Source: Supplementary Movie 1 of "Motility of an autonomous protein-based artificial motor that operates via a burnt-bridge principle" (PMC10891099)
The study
The authors build the "Lawnmower", a 2.8 µm microsphere (density 1.6 g/cm3) covered with many copies of the protease trypsin, which can bind and cut peptides. They place these beads in buffer on glass coated with an F127 polymer brush, either carrying peptides ("peptide lawn") or without them ("bare lawn"), and track bead positions over time. There are no cells.

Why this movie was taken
It is an example from the two-dimensional experiments on a peptide lawn, not in channels; the authors say it was not used for data analysis. Imaging is brightfield, without fluorescence, so the peptides and their cleavage are not visible. The two black circles are Lawnmowers. A reviewer noted dust-like contaminations in the background; the paper does not identify them. Single panel, no clock or scale bar; the bead diameter (2.8 µm) can serve as scale. Playback is 100 times real time. The 2D experiments were recorded at 10 s per frame, but the interval for this particular file is not stated separately.

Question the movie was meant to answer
How does the position of each Lawnmower on the peptide lawn behave over time?

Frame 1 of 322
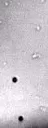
Each Lawnmower is a synthetic motor, a 2.8 µm bead carrying many trypsins that can grip and cut the peptides displayed on an F127 brush. The bead is denser than water, so it should settle and explore the lawn essentially in two dimensions, while the brush limits nonspecific sticking to the glass. Thermal agitation supplies the steps, and the chemistry can bias them. Several trypsin-peptide bonds at once should tether the bead, and cleavage releases bonds and leaves product that trypsin holds less well. In such "burnt-bridge" designs, a bead at the edge of its own cut patch tends to bind fresh substrate ahead, which can favour outward motion over retracing. The balance of binding and cutting matters: in a model of a polyvalent hub, both very slow and very fast cleavage can stall it [PMC9228586].

The movie asks how these influences play out in each bead's position over time. At the start, two Lawnmowers sit as separate, single dark spheres about eight bead diameters apart, roughly 22 µm, so they are probably working on separate patches of lawn. One frame cannot tell whether either is tethered or free, and binding and cleavage are invisible in brightfield. The small bright features are unidentified, but any that stay fixed can serve as landmarks.

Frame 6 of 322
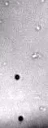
The two Lawnmowers are now in different mobility states: one moves across the lawn while the other is held. The bead farther from the dark edge travels about three-quarters of its diameter, roughly 2 µm, partly away from its partner and partly sideways. Its steps are uneven: it barely shifts at first, makes one larger step of about 1.3 µm midway, then slows. That would fit a few trypsin-peptide bonds letting go by cleavage or unbinding, a thermal step, and rebinding on nearby peptide. If frames are 10 s apart, however, a free bead this size near a surface could diffuse as far, so the path does not yet show chemically biased motion.

The other Lawnmower stays put within measurement error, as do the background features, which argues against stage drift. Attached objects cannot report a gentle flow, so that stays possible for the moving bead. Free diffusion should have moved the held bead visibly, so it is probably tethered, either by many trypsin-peptide bonds or by nonspecific sticking at a brush defect.

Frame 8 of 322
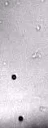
The mobile Lawnmower keeps travelling, covering about 2 µm, or 0.7 of its diameter, almost purely sideways in two similar steps of roughly 1 µm. It therefore does not settle into a lasting hold after the slowing seen earlier, so any bonds that slowed it were probably few or short-lived. Two aligned steps are what a bead leaving its own cut patch for fresh peptide might make, but random steps often line up too. If frames are 10 s apart, these displacements are also within what free diffusion near the surface allows. A burnt-bridge bias would have to show as persistence over many more steps.

The partner remains fixed within measurement error, so the mobility difference persists and stage drift still looks unlikely. The moving bead's brighter centre is probably a slight focus shift, since the stationary background features change appearance too, so it is not evidence of lift-off.

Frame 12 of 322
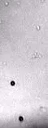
The mobile Lawnmower turns and travels toward its held partner, covering about 3.5 µm, or 1.2 bead diameters. Its pace is uneven: two short steps of about 0.5 µm, one jump of about 2 µm that also reverses its sideways direction, then a step of about 1 µm. A few trypsin-peptide bonds could have slowed the short steps, with cleavage or unbinding permitting the jump. However, at 10 s per frame, this whole range fits free diffusion near the surface. The turn undoes its earlier outward movement and brings the two beads about 1.5 µm closer than they started. All four steps share a component toward the partner, but that run is too short to show burnt-bridge persistence.

The partner stays put within error, so it is probably still tethered or stuck. The mobile bead's change of direction argues against a steady current dominating its motion.

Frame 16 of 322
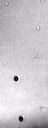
The mobile Lawnmower reverses its approach and moves away from its held partner, covering about 3.3 µm, or 1.2 bead diameters. It opens with its largest step, about 1.4 µm, followed by steps of roughly 0.6, 0.9 and 0.8 µm. Since even the shortest step is well above tracking error, the bead never arrests for a full frame interval, so any trypsin-peptide bonds are probably few or quickly released by cleavage or unbinding.

All four steps carry the bead away from the partner, with one brief sideways reversal, making this a fairly straight run. A bead leaving cut peptide for fresh lawn could move this way, but the preceding run pointed toward the partner, and two short, opposed runs do not establish persistence. At 10 s per frame, near-surface diffusion still covers these step sizes.

The partner remains fixed within error, still consistent with multivalent tethering or nonspecific sticking.

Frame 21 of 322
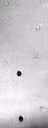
The mobile Lawnmower keeps heading away from its held partner at an uneven pace. It covers about 3.4 µm net, or 1.2 bead diameters, in steps of roughly 0.8, 0.3, 1.1, 0.5 and 1.1 µm. The second step is short but still several times the tracking error of about 0.05 µm, so the bead slows without being arrested. A few trypsin-peptide bonds dragging on it could produce such a slow moment, although an unheld bead can make one small step by chance.

None of the last nine steps clearly returns toward the partner, making this the longest directed run so far. The bead has gone about 6.7 µm since turning, where randomly turned steps of the same sizes would typically give about 3 µm. Leaving cut peptide for fresh lawn could sustain it, but so could gentle flow, a slight surface tilt acting on this dense bead, or luck. At 10 s per frame, near-surface diffusion could still cover this distance.

The partner remains fixed within error.

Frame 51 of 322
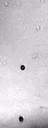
The mobile Lawnmower ends its outward run, wanders back and forth over the same strip of lawn, then moves off again, all without being held. For about 20 frames it keeps taking steps of roughly 0.9 µm, as long as before, but they cancel: it goes about 3 µm outward, returns by nearly as much toward its partner, and repeats this over a shorter range. In the last nine frames its steps average about 1.2 µm and add up, carrying it roughly 4 µm outward and 3.5 µm sideways, with one jump of about 2 µm. The net shift for the whole interval is only about 4 µm, after some 30 µm of travel.

The lack of progress therefore comes from turning, not from arrest, and looks like ordinary random search. Fast-changing trypsin-peptide bonds could shorten every step, but nothing singles out these 20 frames as a tether. The backtracking weakens steady flow or surface tilt as the explanation for the earlier run, and it shows that any outward bias is not strict.

The partner remains fixed within error, a genuine hold that still does not distinguish multivalent tethering from nonspecific sticking.

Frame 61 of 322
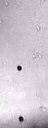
The mobile Lawnmower's departure does not continue, because its steps again largely cancel, although it is not held. Over the first five frames it jitters in steps of about 0.4–1.0 µm and ends only about 0.9 µm from where it began. Two steps of about 1.4–1.5 µm then carry it mostly sideways, and two shorter ones follow, toward and then away from its partner. The net shift is about 2 µm, or 0.7 bead diameters, with almost no change in distance from the partner.

The average step, about 0.9 µm, is no shorter than during its earlier travel, so the small net shift reflects reversals and needs no lasting trypsin-peptide hold. If frames are 10 s apart, each step is somewhat shorter than a free bead near the surface should take, so bonds that turn over quickly may drag on it throughout. The back-steps show no strict avoidance of recently visited lawn.

The partner remains fixed within error.

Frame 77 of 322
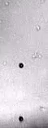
The mobile Lawnmower roams without getting far, looping back past where it began, so on this scale its motion looks more like a random search than a steady outward march. It first moves about 2.5 µm toward its partner and to one side, dithers there for a few frames, then crosses about 2.5 µm sideways. A single jump of about 2.5 µm at frame 71 throws it outward again, and shorter steps of 0.2–0.9 µm follow. It travels about 14 µm in all, but its net shift is only about 1.8 µm.

The return brings its centre within roughly 0.7 µm of the starting point. A strict burnt-bridge walker should avoid cut lawn, but the trypsins probably reach peptides only in a contact patch much narrower than the bead, so fresh substrate could survive beside the old track.

At 10 s per frame, the jump is about what a free near-surface bead could occasionally make, so bonds restraining it then were probably few or absent. The partner remains fixed within error.

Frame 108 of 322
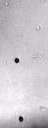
The mobile Lawnmower now shows its first real stop, followed by an abrupt loosening and a sudden escape. From frame 77 to 92, about 150 s at 10 s per frame, it stays in place with a jitter of only about 0.07 µm. That is slightly more play than the fixed partner shows, as a short flexible tether might allow. At frame 93 it slips about 1.3 µm toward its partner, then wanders within about 1.5 µm of the stop in steps near 0.7 µm. At frame 107 it leaves in one jump of about 3.7 µm, away from the partner and to one side.

A free bead near the surface would typically move more than 1 µm every 10 s, so chance cannot explain the stop. Several trypsin-peptide bonds could hold the bead until cleavage or unbinding frees it, although a reversible nonspecific contact remains possible.

The jump is unusually long for a single interval, two to three times a typical free step, so the bead was probably fully released for that moment. This favours intermittent binding over directed motion. The partner stays fixed within error, without any such release.

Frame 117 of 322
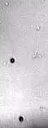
The mobile Lawnmower stays loose after its release but does not continue its outward run, so the escape did not start lasting directed travel. It shifts about 0.6 µm sideways, then moves toward its partner, gently at first (about 0.6 µm over two frames) and then about 0.9 µm over the next two. It reverses in a step of about 1 µm, passing within roughly 0.5 µm of its starting point, and continues sideways for another 2.3 µm over the last three frames. The net shift is about 2.5 µm, or 0.9 bead diameters.

This backtracking again fits a mostly random search, though fresh peptide beside a narrow cut track could still be pulling on the bead. The early moves are slightly short for free near-surface diffusion at 10 s per frame, so brief, weak trypsin-peptide bonds are possible, but nothing resembles the earlier firm stop. Release and re-arrest are therefore not a regular cycle at this scale.

The partner remains fixed within error.

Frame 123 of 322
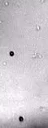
The mobile Lawnmower resumes a run away from its held partner, covering about 3.8 µm, or 1.4 bead diameters, without a firm stop. Its steps alternate between longer and shorter, roughly 0.9, 0.5, 1.4, 0.6, 1.3 and 0.7 µm. The second is almost purely sideways and the others all carry it outward, while its sideways shifts nearly cancel. A few short-lived trypsin-peptide bonds could shorten some steps until cleavage or unbinding frees the bead, but this alternation is too brief to be a rhythm.

Random turns between steps of these sizes would typically give a net shift of only 2–2.5 µm, so this run is fairly straight. Fresh peptide ahead could favour that, but such runs also occur by luck in a long track, and at 10 s per frame a free near-surface bead could travel this far.

The partner remains fixed within error. The gap has grown from about eight bead diameters at the start to about thirteen, entirely through the mobile bead's travel.

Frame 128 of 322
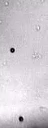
The mobile Lawnmower alternates between slow moments and jumps, its most uneven stepping since the escape. It shifts only about 0.2 and 0.3 µm over the first two frames, the second slightly back, then jumps about 1.0 µm away from its partner. It slows again, with a 0.3 µm step slightly back, before a second outward jump of about 1.2 µm. The net shift is about 2 µm, or 0.7 bead diameters, nearly all of it in those two jumps.

These short steps are well above tracking error and larger than the jitter of the earlier firm stop, so the bead slows without being arrested. If frames are 10 s apart, a free near-surface bead would rarely make three such small steps in five. A few trypsin-peptide bonds, ended by cleavage or unbinding, could slow it, as could weak nonspecific brush contacts. Such a cluster can also arise by chance among this bead's generally short steps. The jumps themselves need only thermal motion. Both point outward, extending the previous run, as fresh peptide ahead might favour, but two jumps cannot establish bias.

The partner remains fixed within error.

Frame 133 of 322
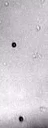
The mobile Lawnmower now advances steadily instead of slowing and jumping. It covers about 3.2 µm, or 1.1 bead diameters, in five even steps of roughly 0.6–0.9 µm. Each carries it away from its partner, while its sideways shifts mostly alternate.

If frames are 10 s apart, a free near-surface bead could cover this net distance, but its individual steps would typically be longer, more variable and less aligned. Slow yet straight motion is what a few trypsin-peptide bonds would give if they turned over quickly, dragging on the bead while fresh peptide ahead biased it outward. Since frame 117 the bead has gone about 9 µm outward with only two slight back-steps, against roughly 3 µm expected from random turns. Taken together, these runs make luck less likely than each does alone, though I picked out this stretch afterwards. Intermittent gentle flow, or a slight tilt acting on a weakly held bead, could also do this.

The partner remains fixed within error, so it cannot report such flow.

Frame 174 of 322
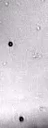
The mobile Lawnmower's outward run ends in a local search with no net progress away from its partner, although the bead keeps moving at its usual pace. Its steps still average about 0.9 µm, but they cancel. A jump of about 3 µm at frame 143 and another of about 2 µm at frame 155 take it outward, and each time it drifts back within a few frames. By frame 167 it is about 0.1 µm from where it was at frame 140, and it ends only about 2 µm from its start.

Since the steps are not shortened, no lasting trypsin-peptide hold is needed to explain the lack of progress. Steps of these sizes turned at random would typically end nearly 7 µm away, but ending as close as this happens about one time in ten. Revisited lawn is clearly not forbidden, perhaps because peptides survive there. The failure to continue weakens steady flow or tilt, and makes luck or intermittent flow more plausible for the preceding run, since a fixed outward bias should have shown here too.

The partner remains fixed within error.

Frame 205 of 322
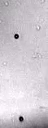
The mobile Lawnmower goes on searching locally for about twenty frames, then makes a new outward run, without a hold in between. It first shifts about 1.3 µm toward its partner and sideways, then about 2 µm back past its start. Up to frame 195 its steps still average about 0.9 µm. One step of about 2 µm at frame 194 cancels a sideways excursion, so it ends near earlier positions without having stopped. From frame 196 to 202 a string of steps of about 1–2 µm carries it roughly 5 µm outward and 4 µm sideways, after which it slows again.

This departure therefore differs from the earlier escape, which followed a real arrest and took one jump. No release of bound trypsin needs to be invoked; a run of longer, aligned thermal steps is enough, and a lower number of bonds at that moment is only a guess. The net shift of about 5.7 µm, or two diameters, is no more than a free near-surface bead could make at 10 s per frame, though the run again points outward.

The partner remains fixed within error, the gap now about seventeen diameters.

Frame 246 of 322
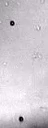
The mobile Lawnmower makes a second outward gain, including one very long jump, and then returns to a local search farther out on the lawn. It first covers about 4.5 µm outward over seven frames in ordinary steps. At frame 215 it jumps about 4.2 µm in one interval, outward and sideways, and stays near its new distance. It then gives back about 3 µm toward its partner and swings a few micrometres from side to side, ending only about 1.7 µm from its frame 219 position.

The jump is four to five times its usual step, and is long even for a free near-surface bead, which typically moves 1.5–2 µm in 10 s. A moment of full release, when no trypsin-peptide bond was engaged, would be the simplest source. A longer gap between these two frames cannot be excluded. The later steps are the bead's usual 0.8 µm, so the local search reflects turning, not a new hold.

The partner remains fixed, and the gap is now about nineteen diameters. The total gain of roughly 31 µm is about twice what random turns between the measured steps would give. Burnt-bridge bias, weak flow or tilt, or luck could explain that.

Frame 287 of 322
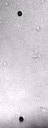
The mobile Lawnmower makes its longest jump and then comes to a stop, so its hold on the lawn has become firm. At frame 251 it leaps about 4.5 µm straight outward in one interval, which is nearly all of its early gain. Ordinary steps take it about 3 µm farther by frame 261, its most distant point. It then drifts about 2 µm back toward its partner and more than 2 µm sideways, and by frame 272 it is still. It slips about half a micrometre in small steps from frame 277 to 282, and from frame 283 it no longer moves.

The jump is again long for a free near-surface bead at 10 s per frame and suggests a moment without bonds. The stop, by contrast, would be impossible for a free bead. The short slip between two still periods looks like some attachments giving way and others taking over, as trypsin-peptide bonds could do while cleavage proceeds. A bead settling onto a brush defect could look the same.

The gap is now about twenty-one diameters, a gain of roughly 37 µm, so outward bias or weak flow remains plausible but unproven. The partner remains fixed within error.

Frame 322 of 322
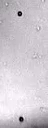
The mobile Lawnmower stays completely arrested, so both beads are now held. Its position scatters by only about 0.02 µm, no more than the fixed partner, and it has not moved since frame 283. At 10 s per frame, a free near-surface bead would typically move about 9 µm over the last 35 frames, so chance is not a credible explanation.

This arrest is both longer and tighter than the stop at frames 77–92, when the bead kept some play. Many trypsin-peptide bonds on fresh lawn could stall it, or it may have stuck at a brush defect. Its duration, about 6.5 min at 10 s per frame, does not decide between them. In a peptide channel of the same study, a Lawnmower lies still for roughly 10 min and then moves on, so long holds can be reversible. The recording ends before any release.

The partner, fixed throughout, may simply be in a similar held state. Overall, position over time combines a wandering search, occasional long jumps and two real holds. The net gain of about 37 µm hints at outward bias, but one moving bead without a bare-lawn comparison in the same geometry cannot establish that cleavage drives it.

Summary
Each Lawnmower carries many trypsins that can bind and cut lawn peptides. Several bonds should hold the bead, cleavage or unbinding should loosen it, and thermal motion should supply the steps. Binding and cleavage are invisible here. Times assume 10 s per frame, which is not stated for this file.

One bead stays fixed within error for the whole movie (about 54 min). The other wanders in steps of about 0.8 µm that often cancel. Away from its two holds, slow progress comes from turning, not from shorter steps. It has a firm but slightly slack hold at frames 77–92 (13–15 min), loosens at frame 93, and jumps 3.7 µm away at frame 107 (18 min). It runs outward at frames 117–133 (19–22 min), searches locally to about frame 195, and runs outward again at frames 196–215, ending in a 4.2 µm jump. After a further search it jumps 4.5 µm outward at frame 251 (42 min), stops by frame 272 (45 min), slips slightly, and is locked from frame 283 (47 min) to the end.

The gap grows from about 22 to 59 µm, a net gain of about 37 µm, with about 10% uncertainty because the bead itself is the scale.

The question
The movie answers partly. It clearly shows how position behaves: one Lawnmower never leaves its site, while the other wanders, backtracks, jumps, is held twice, and ends about 37 µm farther away (compare frames 1, 92, 107, 133, 251 and 322). The holds at frames 77–92 and from frame 272 are the strongest evidence for attachment. Beads in the study's bare-channel movie never stay put for more than about 35 s in up to an hour, so holds are not what a bead on bare lawn normally does.

The movie does not show why the bead moves outward. Random turns between the same steps would typically give about 17 µm, and reach 37 µm about one time in a hundred. But successive steps are not correlated in direction, and flow, tilt or luck could produce the drift. The bare-channel beads, if moving as freely in two dimensions, would typically wander about 36 µm in the same time. One moving bead cannot establish cleavage-driven motion.

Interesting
1. The two Lawnmowers differ completely in mobility on the same lawn. The fixed bead may have more active trypsin, denser peptide beneath it, or a brush defect. The difference is certain, the cause is not. Adding soluble trypsin inhibitor, competing peptide or protease-dead beads, and comparing with bare lawn, would separate specific from nonspecific holding.

2. The mobile bead arrests after long travel (frames 272–322), after an earlier, looser hold that it escaped. It could be stalled by many bonds on fresh lawn or stuck on a defect. I am confident of the arrest and do not favour either cause, since a Lawnmower in a peptide channel of the same study resumed after lying still for about 10 min. Longer recording, or free peptide added to compete it off, would test this.

3. The bead usually moves slowly, with a diffusivity of about 0.03 µm²/s against about 0.12 in the bare channels, yet makes rare jumps of 3.7–4.5 µm that fit freer motion. Fast-changing bonds may drag on it, with the jumps as moments of full release. Confidence is low, because the frame interval is uncertain, the geometry differs, and a moving bead in a peptide channel was not slowed. Faster imaging of many beads on peptide and bare lawns would test it, and fluorogenic peptides could show whether the lawn it often recrosses has been cut.

